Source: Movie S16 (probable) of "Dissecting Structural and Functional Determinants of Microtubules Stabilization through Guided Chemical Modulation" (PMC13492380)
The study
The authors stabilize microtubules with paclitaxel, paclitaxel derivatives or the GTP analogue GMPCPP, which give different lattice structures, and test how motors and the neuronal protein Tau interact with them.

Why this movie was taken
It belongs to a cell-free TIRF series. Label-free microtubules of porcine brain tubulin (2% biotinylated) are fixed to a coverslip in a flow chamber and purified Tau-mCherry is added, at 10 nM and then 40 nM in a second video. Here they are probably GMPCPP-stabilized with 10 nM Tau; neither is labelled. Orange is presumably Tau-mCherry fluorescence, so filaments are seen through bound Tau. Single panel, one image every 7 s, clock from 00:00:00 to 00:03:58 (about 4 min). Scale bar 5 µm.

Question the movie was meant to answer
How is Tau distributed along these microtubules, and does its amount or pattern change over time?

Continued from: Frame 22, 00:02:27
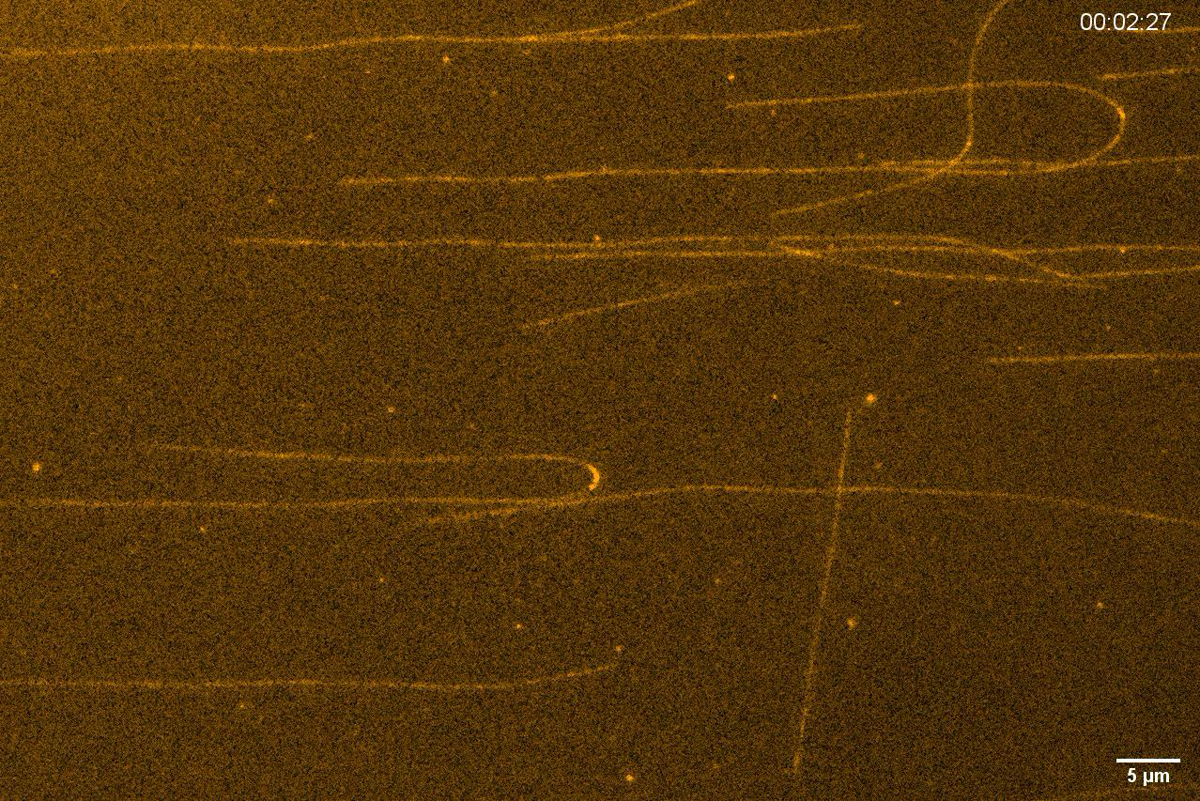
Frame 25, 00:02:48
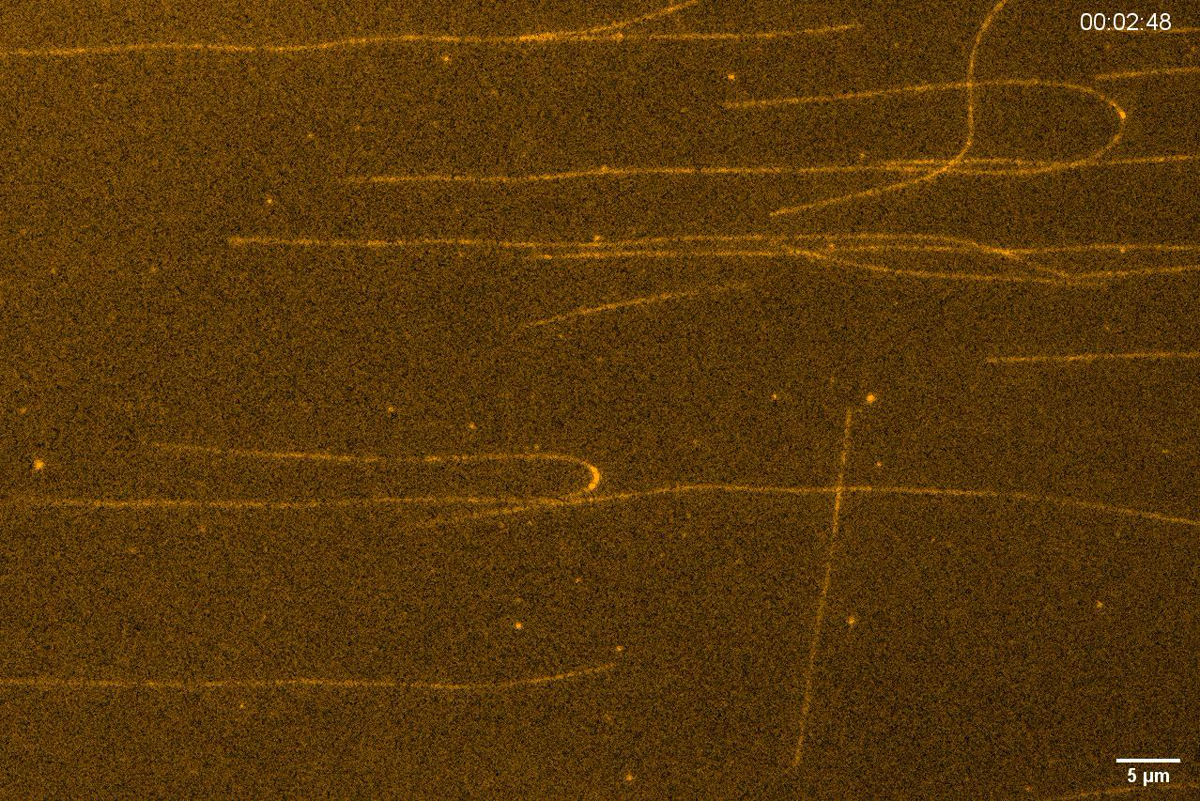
Tau stays near its dispersed steady state over these 21 s. Coverage along the microtubules shows no sustained rise or fall, and no dense patch nucleates and spreads, so the balance of binding and release still favours scattered Tau over cooperative envelopes.

Some sites lose and regain Tau signal. A glass-bound spot above the steep crossing microtubule is present at 2:27, missing at 2:34 and 2:41, and back at the same place at 2:48. Repeated adsorption at a sticky patch could explain this, as could mCherry blinking or slight movement of a tethered cluster, so a spot's disappearance does not by itself prove release or bleaching. The spot on the right-hand part of the paired microtubules stays visible throughout, as a preferred binding site or fixed cluster would. The sharply curving microtubule's small spot, clear until about 2:41, has dimmed by 2:48.

The tight hairpin's tip keeps its strong, confined Tau enrichment, and the broad bend keeps its spot. The short microtubule's loose end is clearer at 2:34 and 2:41, then patchier, consistent with continued small movements near the glass.

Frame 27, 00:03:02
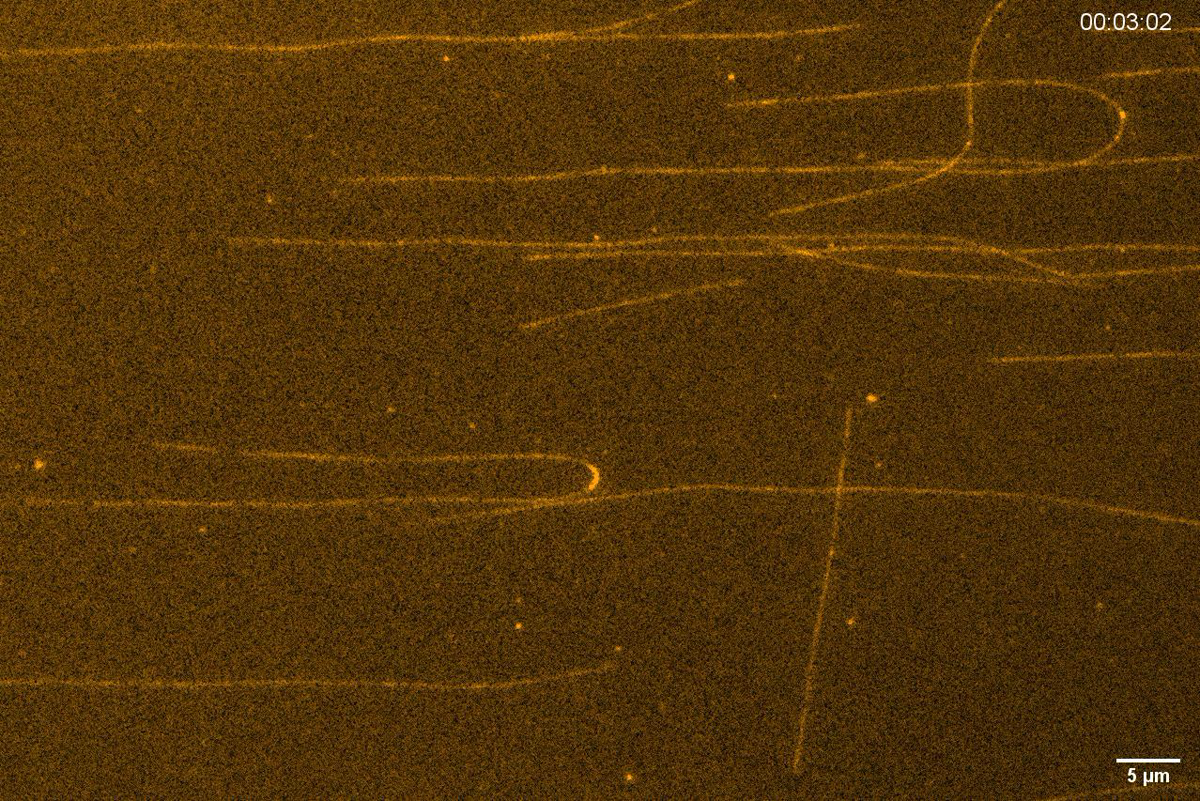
Tau continues to exchange around a dispersed steady state: the microtubules show no sustained change in coverage, and no patch spreads.

The sharply curving microtubule regains a small Tau spot near its bend at 2:55 and still has it at 3:02. The earlier weakening there was therefore not permanent, and this may be a preferred but intermittently occupied site, although a shift in filament height or mCherry blinking could also contribute. A short stretch near the broad bend's free end is brighter at 3:02, close to where a spot appeared at 2:20, and a new spot marks the steep crossing microtubule. None has grown into a domain.

The tight hairpin keeps Tau concentrated at its tip, while its upper limb now has a gap near the free end. A gap was seen in this region at 1:59 and filled later, so repeated lifting of a weakly held segment is plausible, as is sparse Tau. The short microtubule's loose end is clear again, probably back near the glass.

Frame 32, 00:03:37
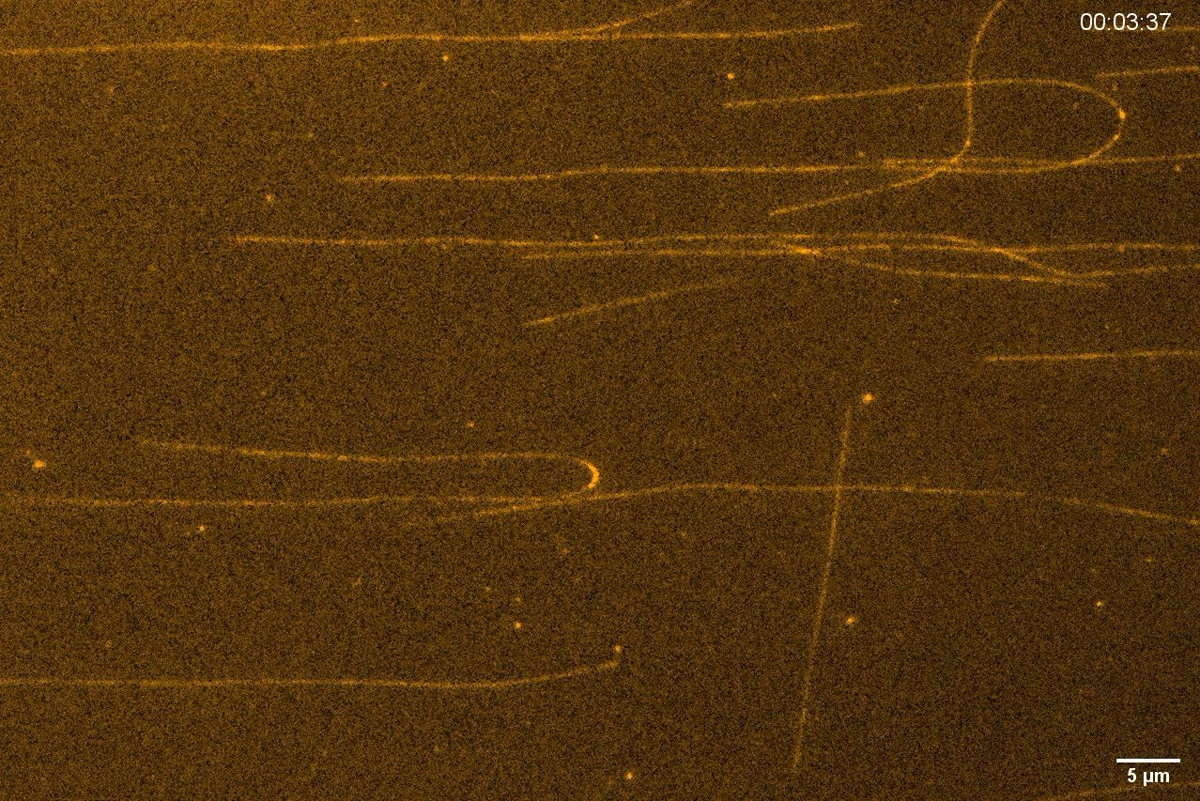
Tau continues to exchange around a dispersed steady state over these 35 s: the microtubules show no lasting rise or fall in coverage, and no patch spreads. The thin stretch near the free end of the hairpin's upper limb does not simply refill: it recovers partly at 3:09, dims again by 3:16 and most clearly at 3:30, then partly recovers by 3:37. It lies where the 1:59 gap was, so this looks like a recurrent weak site, either a loosely held segment that lifts repeatedly or a short stretch that binds little Tau. Its partial refilling still argues against a break.

Small Tau sites turn over as well. The spot on the steep crossing microtubule is lost by about 3:16, so it did not seed an envelope. Several spots stand out where the paired microtubules meet at 3:23, are weaker at 3:30, and the overlap is bright again at 3:37, consistent with brief Tau binding, with overlapping filaments adding signal. On the glass, one spot beside the crossing microtubule lasts to 3:16 and then disappears, by release, blinking or bleaching.

The hairpin's tip keeps its confined Tau enrichment. The lower long microtubule's curved end becomes clearer by 3:30 as the short microtubule's loose end fades, so these ends probably move independently near the glass.

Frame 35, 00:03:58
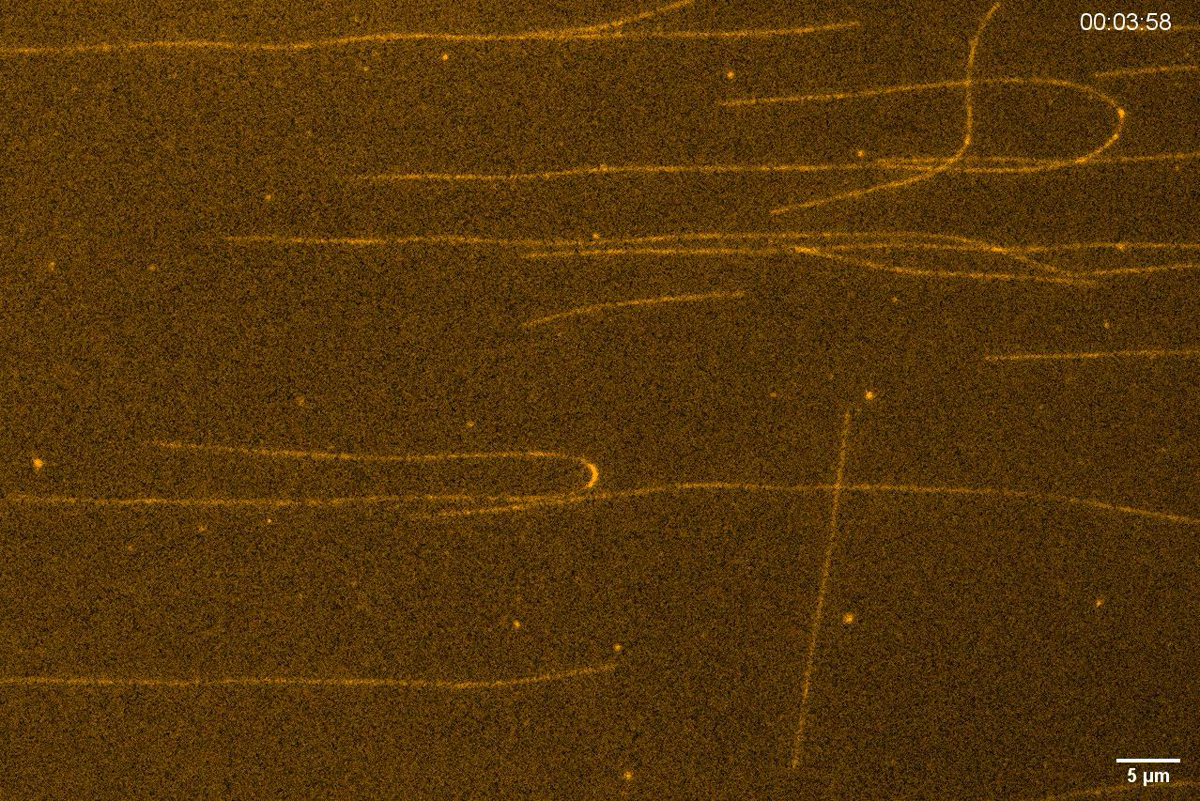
Tau ends the roughly four-minute recording as it began, dispersed along the microtubules with no lasting gain, loss or spreading patch: the bound signal is within about 5% of its starting level. Binding and release therefore look balanced, and cooperative envelopes are not evident under these conditions, though one movie cannot separate the effect of low Tau from that of the probably expanded lattice.

The short isolated microtubule swings once more, as it did in the first minute. Between 3:51 and 3:58 its loose end shifts sideways by about 1 µm while its other end stays put, and it becomes sharp and clear, as expected if it settles near the glass. Its full length is again about 18 µm, as at 0:21 and 2:06, so it has neither grown nor shortened measurably.

Tau's bright spots beside the junction of the paired microtubules have weakened by 3:44, while the overlap itself stays bright, and the spot on their right-hand part is clear from 3:44 to 3:58, consistent with local exchange. Two glass-bound spots brighten at 3:44 and remain, one fainter. The hairpin's tip keeps its Tau enrichment, the most stable local feature, whether from curvature or lattice damage.

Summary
Tau-mCherry binds along the outside of immobilized, probably GMPCPP-stabilized microtubules. Other work shows that individual Tau molecules bind, diffuse and detach, and that on permissive lattices they assemble into dense, sharp-edged envelopes; GMPCPP lattices, held expanded, do not support them (PMC13619133). Here Tau already covers the microtubules thinly at 0:00 and remains dispersed at 3:58. Brief gaps open and refill (about 0:35 and 1:52-2:13), one stretch near the free end of a hairpin limb is thin repeatedly (1:59, then about 2:48-3:30), and small spots come and go without spreading. This fits exchange balanced around a steady state, although noise, mCherry blinking and slight lifting from the glass could produce some of these changes. Tau stays concentrated at the tip of one tight hairpin throughout, while a broader bend keeps a smaller spot of varying strength. The short isolated microtubule's loose end fades, returns and swings sideways by up to about 1 µm, in the first minute and again at 3:58, yet always settles to the same length of about 18 µm. It therefore moves through the shallow excitation layer rather than growing and shrinking. Tau also adsorbs to the glass, where some spots last the whole movie and others are lost abruptly, including one of the brightest at 1:10-1:17.

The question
Tau is distributed along the full visible microtubules as weak, slightly grainy coverage, with local enrichment at the hairpin tip and a few small sites. Its overall pattern does not visibly change over four minutes, as 0:00, 1:52 and 3:58 show, and no envelope nucleates and spreads. Nor does its amount change much: the mean signal above background along the microtubules ends about 5% above its start, close to the frame-to-frame scatter of about 3%, and its unevenness along them stays the same. Bleaching could still hide slow binding, and binding began before the first frame, so the approach to steady state is missing. In a companion movie of the same series, probably 10 nM Tau on paclitaxel-stabilized microtubules, sharp-edged dense segments form within the first minute, then lengthen and merge. The assay can therefore show envelopes, and low Tau alone is unlikely to explain their absence here, which points to the lattice. This remains tentative because the lattice and concentration of both movies are inferred.

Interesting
1. Tau stays enriched at the hairpin tip (radius roughly 1.5 µm), at about five times the signal of its limb, but not along the limbs. Strong bending may open a local lattice state that Tau prefers; lattice damage or a trapped cluster are alternatives. I am confident of the enrichment, less so of the cause. Bending straight microtubules by flow while imaging Tau, with bleaching and recovery at the tip, would test this.

2. Gentler bends behave differently: the broad bend carries a spot rather than a coated curve, and the sharply curving microtubule carries a small spot that is present most of the time but dims briefly (0:35, 2:48, 3:44). Tau may need a curvature threshold, or these may be defects. Confidence is low with so few bends. Plotting Tau intensity against curvature over many independently labelled microtubules would help.

3. Some spots return at the same place. One on the right-hand part of the paired microtubules is clear at 0:07, 1:17, 2:06, 2:27 and 3:44-3:58, and weak between some of these. These may be defects or filament contacts that recapture Tau; blinking is possible. Confidence is moderate for recurrence, low for mechanism. Faster single-molecule imaging, with defects mapped by labelled tubulin incorporation, could distinguish them.

